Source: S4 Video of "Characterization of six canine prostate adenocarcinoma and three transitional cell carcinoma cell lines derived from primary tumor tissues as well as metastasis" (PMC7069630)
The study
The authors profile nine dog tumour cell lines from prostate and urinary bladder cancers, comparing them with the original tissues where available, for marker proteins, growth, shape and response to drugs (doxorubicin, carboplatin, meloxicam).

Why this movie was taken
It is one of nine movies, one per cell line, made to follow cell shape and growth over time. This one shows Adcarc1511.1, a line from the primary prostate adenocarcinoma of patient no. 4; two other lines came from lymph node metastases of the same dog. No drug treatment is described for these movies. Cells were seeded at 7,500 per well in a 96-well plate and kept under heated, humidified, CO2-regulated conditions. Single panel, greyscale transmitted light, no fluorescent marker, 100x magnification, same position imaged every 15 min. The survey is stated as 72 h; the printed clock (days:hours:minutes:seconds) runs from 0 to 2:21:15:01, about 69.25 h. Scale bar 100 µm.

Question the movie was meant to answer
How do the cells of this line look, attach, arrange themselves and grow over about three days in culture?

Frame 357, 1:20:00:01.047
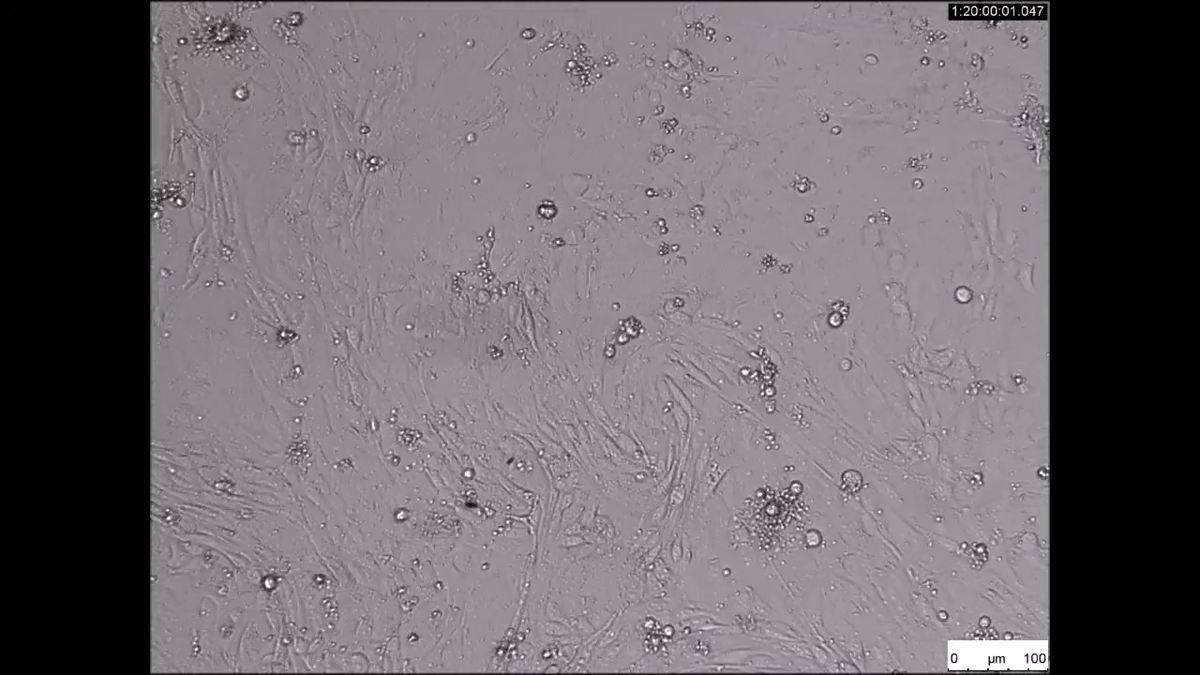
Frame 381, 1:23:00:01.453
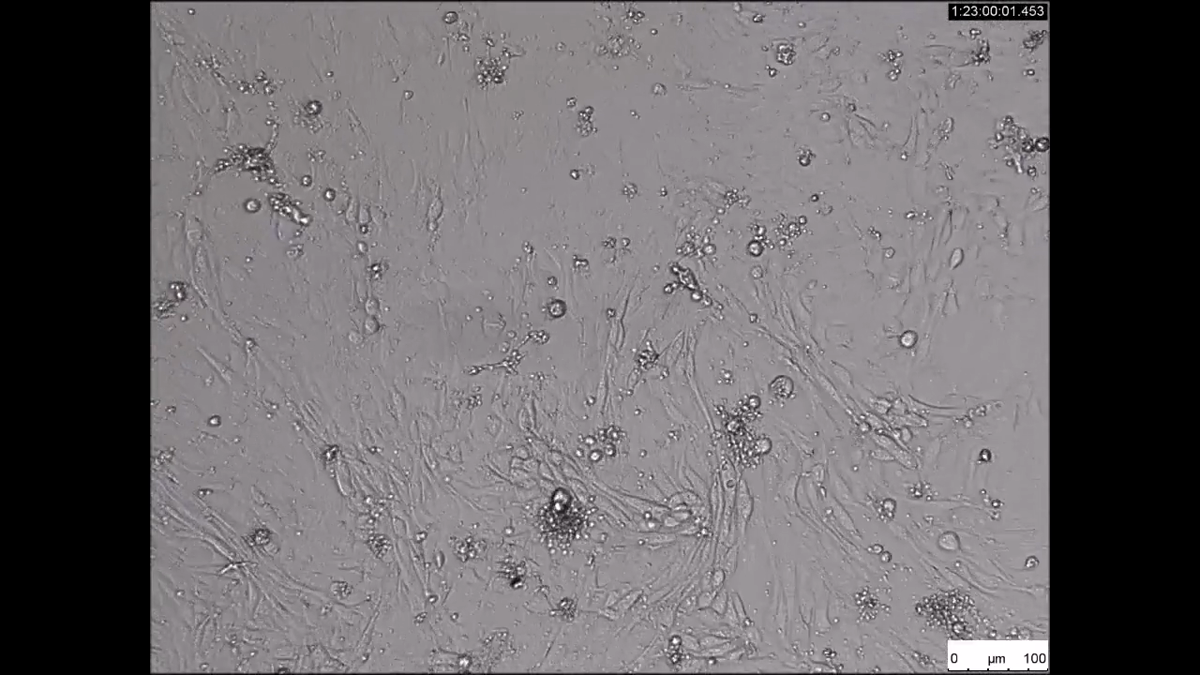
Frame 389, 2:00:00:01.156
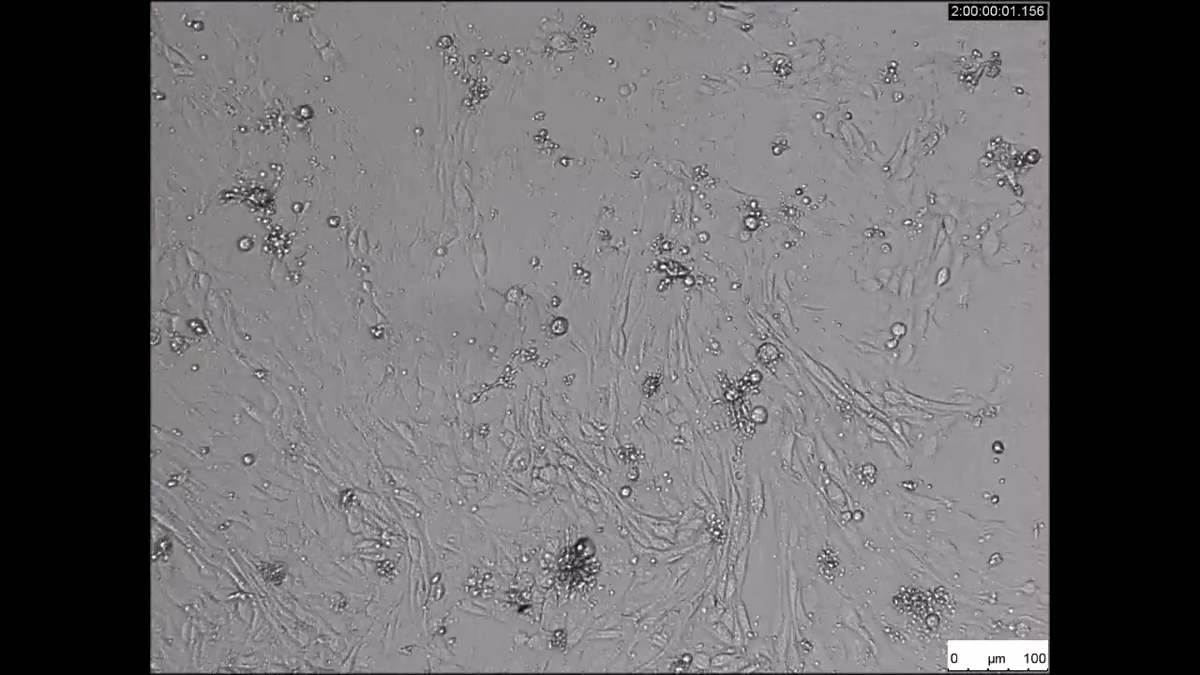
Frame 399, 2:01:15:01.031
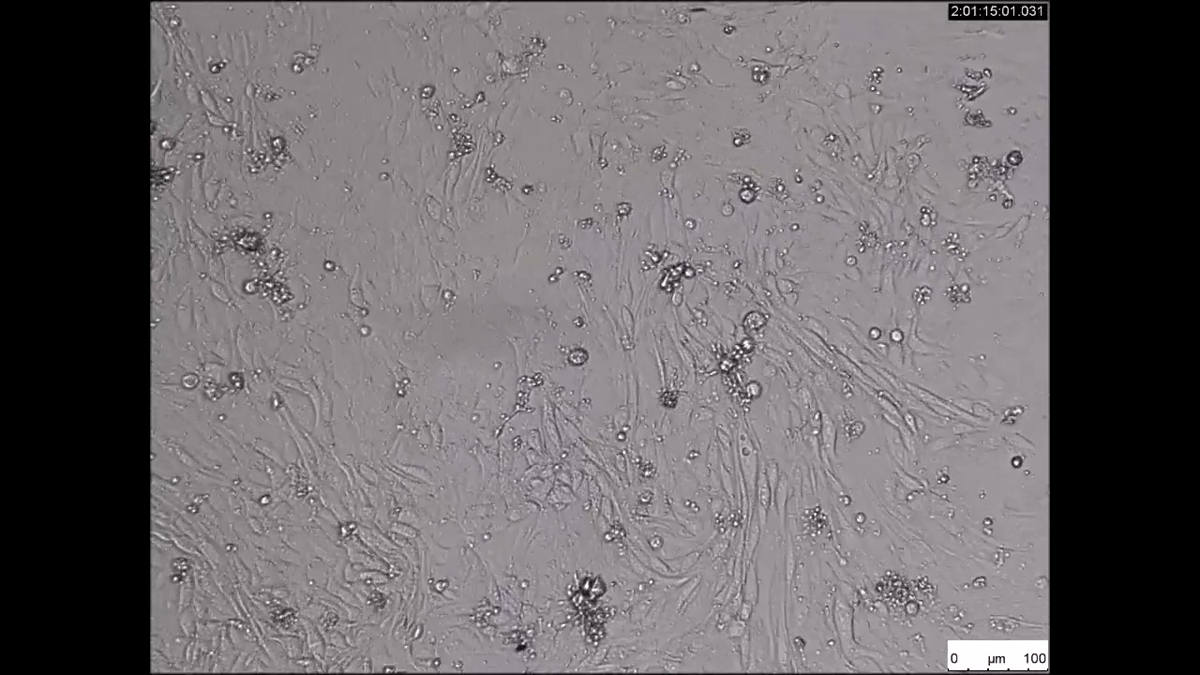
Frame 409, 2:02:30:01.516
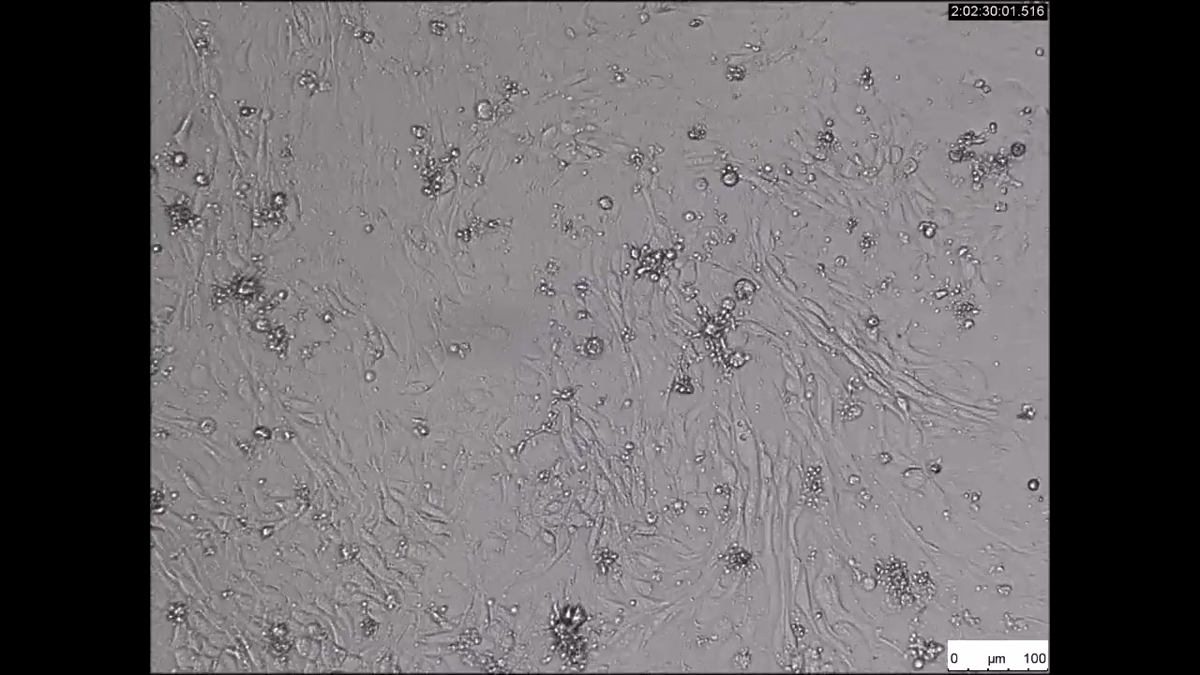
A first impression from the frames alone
Fragmenting cells recur where cell alignments converge or strands end. Seen: a vesicle rosette sits at the end of two straight parallel strands at about 39-41 h. Beads at the tip of the V become a rosette near 48 h. Another rosette lies where curved and straight strands meet at 50.5 h. Cell tips converge on a beaded chain at about 53 h, and a non-spreading round pair lies along a taut upper-left cable by about 65 h. Established elsewhere: in epithelial monolayers, defects in cell alignment can concentrate compression and trigger apoptotic extrusion. Inference: death here may be guided mechanically rather than only by nutrient loss. The alternative is that flow carries dead fragments into convergence points.

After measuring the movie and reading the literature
Two of four fragment clumps predate cell convergence
In a crowded dog prostate-cancer culture, two of the four clumps of cell fragments said to form where cells line up had broken up 8-11 hours before, one was mixed and one did form in place, so the movie does not show that alignment triggers death.

What is missing comes first. The movie has no death marker and no force measurement, and my automatic test for strand ends failed on the clearest example. The proposed cause, mechanical guidance, is therefore untested. What can be tested is the order of events and the distance to orientation defects.

The first reader saw clumps of small bright vesicles at strand ends and where alignments meet. The static pictures are real. Of four fragment cases, two broke up well before the convergence. The rosette at the strand junction at 50.5 h came from a burst in flat sheet at 39.25-39.75 h and can be followed while bundles form around it. The beaded chain was fragments at 44.5 h, about 8 h before tips converged on it. A third case, the strand-end rosette, is mixed: one cell was already vesiculated beside spindle tips and another broke up in flat sheet, and the two merged. The fourth, at the V tip, grew in place at a converging bundle tip, as the reader proposed. The fifth item, a round pair on a cable, arises from one round cell becoming two and looks like a division.

The layer moves by a median of about 5 µm per 15 min, enough for transport. Part may be stage drift, which does not change the order of events.

I traced 21 break-up events back and ranked their distance to orientation defects against random points. Mean ranks were 0.39-0.49, where chance is 0.50; planted near-defect points scored 0.08. Some numbers lean the other way. With heavy smoothing, 9 of 21 events lay in the nearest quarter one hour before, against 5.25 expected, and an earlier set of 16 gave z -2.33 in one of six settings. Neither lean is present two hours before. A modest preference cannot be excluded, and selection was neither blind nor fair to dense bundles.

Fragment clusters appear in 4 of 5 other movies sampled; siting was tested in none.

The passages and figures I read in the source paper do not report this. The nearest paper opened links caspase activity to alignment defects in glioma cultures, so the general idea is already in print.

Conclusion for this movie: scattered fragmentation followed by transport and merging is the best account, about 70% likely. Guided death remains possible at about 15%.

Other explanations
(1) Alignment- or compression-guided death. For: V tip (1 of 4); the 1 h lean towards defects at sigma 30 (0.39, z -1.76; 9 of 21 in the nearest quarter). Against: 2 of 4 named cases fragmented well before; the lean is absent 2 h before (0.46-0.49); flow before events was not converging (divergence rank 0.61, z 1.48, 16 events). A modest effect cannot be excluded. About 15%.
(2) Living cells gather on existing debris. For: tips gather on the already fragmented chain (1 of 4). Against: one clear case, passive flow not excluded, no uptake or force test. About 10%.
(3) Nutrient or density loss with no spatial rule. For: bead count rises from about 700 to 3,500 as the field fills. Against: the count includes living-cell texture. Untested; compatible with the best explanation as to why cells die.
(4) Artefact. Duplicated frames and possible stage drift do not create rosettes. Below 2%.

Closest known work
PMC12247727 (passages opened), nearest: in glioma cultures with a live caspase-3 reporter, apoptosis was about 30% higher at -1/2 defects and about 33% lower at the head of +1/2 comets. Same: aligned tumour cells and death sited relative to defects. Differs: marker and averaging against random regions; here no marker, defect sign not separated, no reliable enrichment. Left as new: nothing established; only the debris-first histories in 2 of 4 cases of this movie.
PMC5439518 (Saw et al. 2017): could not be opened; known by title from a check.
PMC12571905 and PMC11378474: not opened, search abstracts only; crowding, energy and compression routes to extrusion.

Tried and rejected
Automatic detection gave 85 candidates, mostly dividing or spindle cells, debris and edge entries, so events were chosen by eye; a relaxed detector gave 36. Choice was not blind, and the detectors under-sample texture-rich bundles, which biases against the claim. First strand mask was contaminated by rosettes and put events farther from strands than chance (0.63). Second was too sparse; it gave lower strand density round clusters in 8 of 10 frames, discarded as a masking effect. Third misses bead-masked bundles. The flow used to back-trace events has errors of about 20 px on the one rosette checked. Stage drift was not removed. Defect signs (+1/2 and -1/2) were not analysed separately.

